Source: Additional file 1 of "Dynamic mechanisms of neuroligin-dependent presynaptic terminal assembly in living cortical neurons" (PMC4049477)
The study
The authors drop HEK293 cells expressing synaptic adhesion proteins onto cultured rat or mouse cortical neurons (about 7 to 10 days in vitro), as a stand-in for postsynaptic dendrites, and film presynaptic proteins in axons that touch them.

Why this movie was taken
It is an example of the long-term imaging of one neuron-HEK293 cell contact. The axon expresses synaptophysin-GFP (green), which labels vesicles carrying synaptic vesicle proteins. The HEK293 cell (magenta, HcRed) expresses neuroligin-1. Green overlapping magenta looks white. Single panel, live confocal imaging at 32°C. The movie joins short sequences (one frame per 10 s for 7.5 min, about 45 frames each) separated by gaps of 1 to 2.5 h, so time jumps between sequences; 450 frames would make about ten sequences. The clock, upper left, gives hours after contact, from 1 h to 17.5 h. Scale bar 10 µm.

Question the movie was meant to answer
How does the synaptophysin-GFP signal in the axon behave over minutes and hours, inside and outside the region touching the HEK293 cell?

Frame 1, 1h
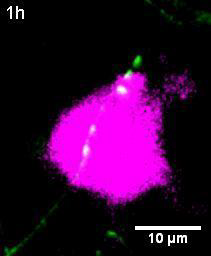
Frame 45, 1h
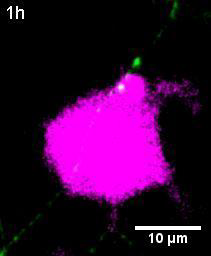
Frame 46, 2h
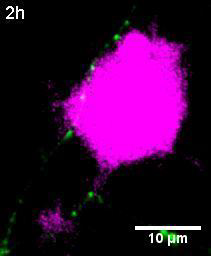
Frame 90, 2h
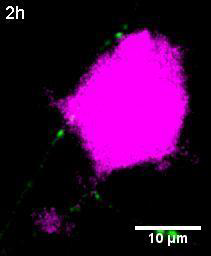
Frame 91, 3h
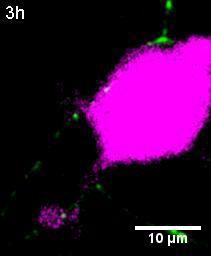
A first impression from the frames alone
Persistent vesicle pools favour the edges and corners of the contact. Seen: at 1 h the mid-crossing clusters leave while the cluster near the cell edge stays. From 2 h to 10 h the main clusters lie mostly at the upper border or corner and at the exit, and the flank between carries mostly small, changing puncta. At 12.5-17.5 h they lie near process tips or just off the cell. Inference: retention may depend on where the HEK293 cell adheres or concentrates neuroligin-1, not on contact length. The reverse is also possible: the HEK293 cell may form corners where the axon already has sticky, neurexin-rich boutons. The uniform HcRed fill cannot show neuroligin distribution. Exception: the 7.5 h pool moves 2.5 µm along the flank.

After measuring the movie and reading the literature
Vesicle pools mostly sit near contact ends
In one axon touching one neuroligin cell, 29 of 33 lasting vesicle-protein spots lay near the ends of the contact, but they come from about two pools seen repeatedly, and other contacts in the paper hold lasting spots in the middle, so no edge rule is shown.

An edge rule needs many contacts and an image of neuroligin or neurexin. Neither is available: this is one axon and one neuroligin-1 HEK293 cell.

Within that limit, the description is partly right. I traced the axon in all ten sequences and asked where synaptophysin-GFP persists through each 7.5 min. Of 33 lasting peaks, 29 lie in the outer quarters of the contact span or just outside it. At 1 h the mid-crossing clusters disperse while pools near the upper end stay. The outer half holds on average 0.88 of persistent signal, against 0.54 for shifted profiles.

These are about two pools seen repeatedly, however. A shift test that respects this gives p = 0.025-0.195, only a few settings below 0.05. All four exceptions are the upper pool, which is 10 µm inside the contact at 7.5 h and wanders along the flank. The lower pool is not yet persistent at 2 h. From 12.5 h the axon has left the flank, so the question of edge or middle lapses.

Bends in the axon are the better correlate (joint p = 0.0025), though I chose that measure after seeing the data, tracing may favour it, and it is absent at 5 and 7.5 h. Tension was not measured.

Two observations bear on cause and point different ways. At 15 and 17.5 h the upper pool stays bright and almost still with no detectable HEK signal on it, so visible contact is not needed to keep a pool. But the bottom-branch pool brightens as processes arrive, and faint HEK signal is intermittently near the lower pool from 2 h. I therefore cannot say that pools came before processes.

The simplest reading, about 55%, is a few stable axonal sites with the cell reshaping around them. The source paper reports this kind of site: neurexin covers the contact, but stable synaptophysin sits almost only at neurexin puncta, perhaps at predefined sites. Its Figure 2B,C shows stable sites well inside contacts and one pool that ends up off the cell. Figure 4B,C shows clusters at a corner and just outside the outline. Position within the contact is not analysed in the text or eight figures I examined, and my searches found no paper on it. The dendrite movie did not repeat the pattern but tests it poorly.

Seen: where the pools are in one contact. Untested: any role of edges, neuroligin, bending or bouton-held processes.

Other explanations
These overlap, so the odds need not sum to 100%.
1. Chance placement of about two pools on an axon skimming a cell (about 45% as reason for the edge pattern). For: joint-shift p mostly 0.05 or more; mid-contact stable sites in Fig. 2B,C. Against: share above the shift mean in 10 of 10 sequences, which are not independent.
2. Axon bending or tension at anchor points (about 30%). For: curvature rank 0.72 against 0.50, joint p = 0.0025; 14 of 20 strongest pools at curvature percentile 0.75 or more. Against: no enrichment at 5 and 7.5 h (0.48, 0.41); 6 of 20 pools are not at strong bends; a bright pool may deflect the traced line; pools may anchor the bends. Tension is not measured.
3. HEK corners or tips concentrate neuroligin and retain vesicles (first reader, about 25%). For: pools at process tips on two axons; the bottom-branch pool brightens as processes arrive; HEK signal near the lower pool from 2 h. Against: the upper pool stays bright off the cell at 15-17.5 h; HcRed cannot show neuroligin.
4. Sticky boutons hold or pull out HEK processes (reverse direction, about 25%). For: processes end at pools as the cell moves off. Against: order unresolved for both candidate pools; other processes end with no pool.
5. Imaging artefact (less than 5%). Green is visible across the cell; Perfect Focus was used. Clipping limits brightness comparisons.

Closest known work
Nearest: PMC4049477 (source, opened). Same assay; stable discrete sites within a wider contact, at neurexin puncta; Fig. 2C shows a pool that ends up off the cell. Left as new: only the descriptive count of pool position relative to contact ends and bends in one contact.

PMC5869020 (opened in passages): in fly motoneurons, focal neurexin-neuroligin complexes stabilise filopodia by 'stick and grow'. Same idea that adhesion spots hold processes; there the processes belong to the axon, in vivo.

PMC4829863 (opened; the word search gave no match): neuroligin-1-coated artificial dendrites induce presynapses.

Seen in search only: PMC3103415, PMC3573046, PMC8978633. No search result reported an edge preference; this search was limited to titles and abstracts.

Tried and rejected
- Sequences as independent samples (p = 0.0004): rejected; joint shift used.
- 'Pool came before the process': weakened after bleed correction showed intermittent HEK signal near the lower and bottom-branch pools from 2 h.
- Hidden HEK contact under the 15-17.5 h upper pool: none detectable after bleed correction; a process below detection remains possible.
- Bending: not rejected. It is a stronger correlate than contact ends here, but chosen afterwards and open to tracing bias.
- S2 as an edge test: dendrites too narrow.

